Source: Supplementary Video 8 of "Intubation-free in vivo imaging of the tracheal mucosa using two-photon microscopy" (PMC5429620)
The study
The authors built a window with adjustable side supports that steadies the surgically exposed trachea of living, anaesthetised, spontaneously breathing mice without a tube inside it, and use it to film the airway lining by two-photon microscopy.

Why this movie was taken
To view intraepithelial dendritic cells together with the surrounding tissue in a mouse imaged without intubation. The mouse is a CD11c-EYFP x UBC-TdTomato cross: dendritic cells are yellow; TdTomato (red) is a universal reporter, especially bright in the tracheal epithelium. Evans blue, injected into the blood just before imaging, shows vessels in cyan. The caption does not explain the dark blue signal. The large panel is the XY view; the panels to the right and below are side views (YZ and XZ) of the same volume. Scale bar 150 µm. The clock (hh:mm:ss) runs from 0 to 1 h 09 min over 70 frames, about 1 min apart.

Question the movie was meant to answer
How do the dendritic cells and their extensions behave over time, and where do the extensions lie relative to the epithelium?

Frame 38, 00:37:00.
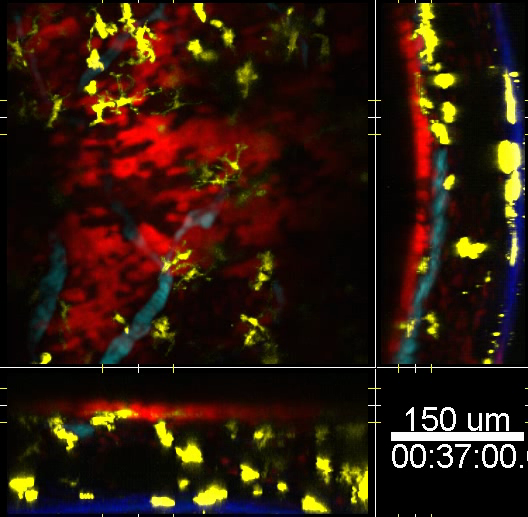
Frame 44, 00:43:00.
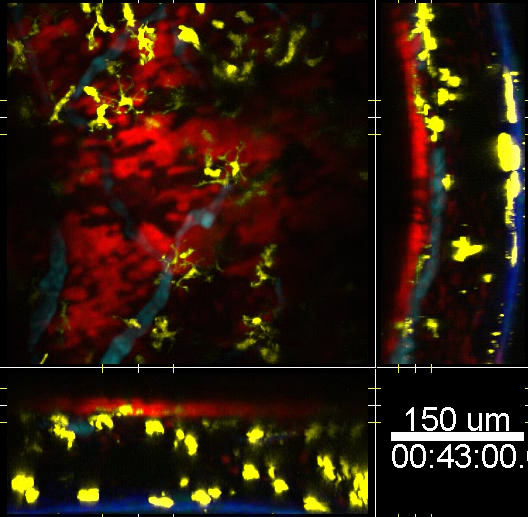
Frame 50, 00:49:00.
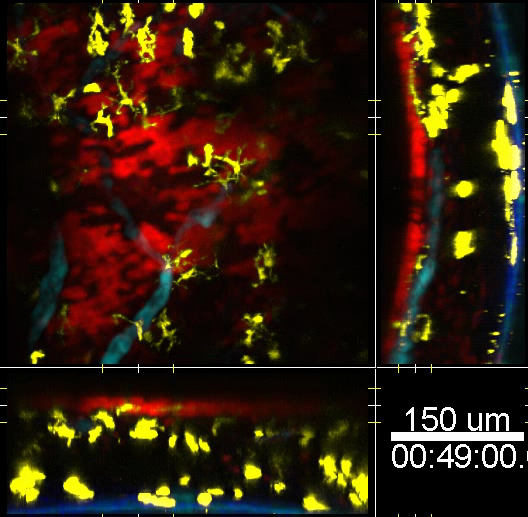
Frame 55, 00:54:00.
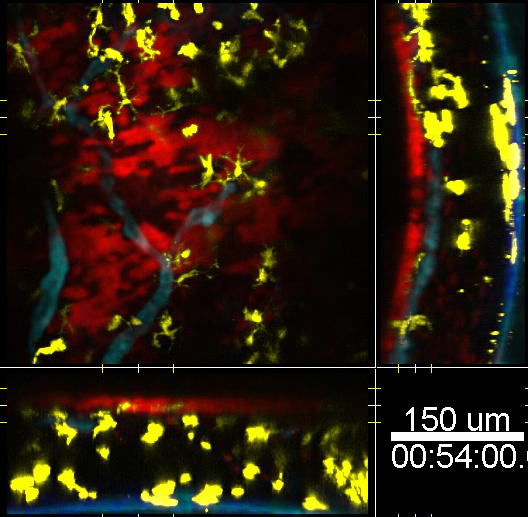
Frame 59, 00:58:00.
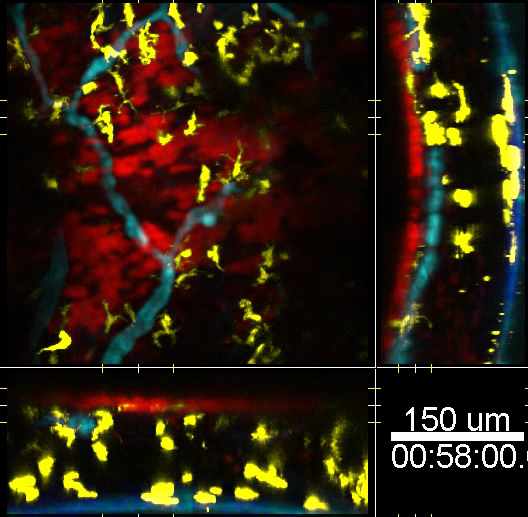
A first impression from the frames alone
EYFP cells build a focal, partly reversible cluster beneath one stretch of epithelium, resembling a small swarm. Seen: one crawler settles there at 36-43 min, others join, and the EYFP mass is greatest at about 48-58 min. It then loosens into fewer bodies by 64-69 min while one further cell arrives. Other stretches of the same epithelial band, including beside the vessel, gain few cells. The build-up overlaps the start of the outer-wall Evans blue rise (about 37 min). Inference: repeated arrival at one focus suggests a local cue, such as a dying cell, a laser microlesion, leaked plasma or a permanent niche, rather than random patrol. Established elsewhere: myeloid cells swarm to or cover microscopic tissue injuries.

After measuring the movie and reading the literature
Immune cells gather loosely under tracheal lining
In one living mouse windpipe, yellow immune cells build up for a while in a small area under the airway lining, but of four crawling cells that could be followed only two stopped there, and the compact "swarm" in the side view is partly an overlap of cells at different positions.

The test the swarm claim needs, directional bias of 3D tracks towards the focus, cannot be run from projected slabs, and the nearest available check does not support it. Of four moving cells that could be followed in the side view, two reached the focus and stayed at least 12 minutes, one passed through and left the slab, and one moved away. This is one event in one mouse.

The build-up itself is seen. Yellow area beneath that stretch of epithelium rises from 15 to about 980 pixels by frames 51-55 and then falls to about 650. The shape survives thresholds from 100 to 220, and a resident control cell shows no such rise. Lateral drift is small. Build-up begins at frames 15-30, before the reader's frame 36. It dips at frames 31-35, when the passing cell leaves.

The compactness is partly geometry. The YZ panel flattens about 80 µm of tissue. Matching depth profiles identifies the slabs (r=0.96), and XZ then shows separate sites: one peaks at frames 51-55 and almost empties by 61-65, while another, beside the vessel and a resident intraepithelial DC, grows only after frame 45. The YZ maximum is their overlap. The dispersal is not lasting either: Video 9, the same dataset, dips, recovers and persists to 97 minutes.

Evidence on the other side: the YZ gain at this focus is the largest of the windows scanned, the two retained cells came from opposite directions, and the mass persists. Several later bodies have untraced origins. A rough random-crawl simulation gives a gain of at least three bodies in 8-96% of runs, depending on guessed parameters, so chance is allowed but not proven. Video 4, the only comparable independent movie, is indecisive.

As to cause, nothing is shown. Epithelial red at the focus follows its neighbours and there is no Evans-blue rise there. The outer-wall dye rise starts after the build-up, which makes leaked plasma unlikely. A dying cell or microlesion is untested.

The paper uses this dataset only for DC probing; Fig. 3a stops at 30 minutes, and Fig. 2 and Supplementary Fig. 4 do not show the event. The nearest paper opened, PMC4366375, calls tracheal DCs sessile. What remains new is a modest single example of EYFP cells crawling and temporarily gathering in vivo.

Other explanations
(a) Local cue (dying cell, laser microlesion, surgical irritation): 0.15. For: two cells retained at least 12 min; persistence to 97 min. Against: 2 of 4 movers did not stop; epithelial red over the focus follows its neighbours; no accelerating rush. Needs a bias test, dead-cell dye and deliberate lesion; none can be run here.
(b) Leaked plasma: 0.02. Outer-wall dye rises from about frame 37-41, after build-up began; non-yellow blue at the focus is 2.8-4.8 throughout, control strip 2.8-4.5.
(c) Permanent niche (resident DC, vessel, nerve): 0.09. Resident IE-DC processes overlie the focus from the start and the late mass lies beside the vessel. Nerve and retention untestable.
(d) Pure artefact of drift, gain or slab edge: 0.02. Excluded as sole cause by checks, though slab-edge crossing does shape the curve (cell A).

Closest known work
Nearest opened: PMC4366375 (passages): CD11c-YFP DCs and mast cells in mouse trachea migrate minimally, called sessile. Same tissue and reporter type; differs in preparation, and no focal gathering in the passages read. Left as new: one in vivo instance in which some EYFP cells crawl (one >100 µm) and a few gather for a time.
PMC5429620 (opened): the source, same data, no gathering reported.
PMC3458805 (opened, passages): CD11c-EYFP airway DC motility in lung slices, altered by neuropeptides; no focal build-up in the passages read; its references list DC-nerve clusters in allergic inflammation.
PMC7372224 (abstract only): neutrophil swarms at damage, dense and self-amplifying; unlike this.
PMC5489177 (abstract only): macrophage aggregates in infected fish.
PMC11601585 (abstract only): CD11c+ clusters in oral mucosa.
PMC8648768 and PMC12083915 (listing only) cite the cloaking and LTB4 swarm papers, which were not opened.

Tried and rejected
My earlier statement that all streams slow at the focus was wrong: seeded tracking shows A left the slab and D moved away. Gain/threshold and lateral drift as sole causes: rejected. Plasma leak: unlikely. Epithelial damage: none visible, but no death marker. Video 4 as null is indecisive: YZ gain 369 µm2 at fixed threshold against 1134; with adapted threshold 519 in a 58 µm slab (about 716 scaled to 80 µm) against 781. Automated tracks merged in the crowd. Simulation rests on guessed cell number and motile fraction. A true 3D bias test cannot be run from projections.

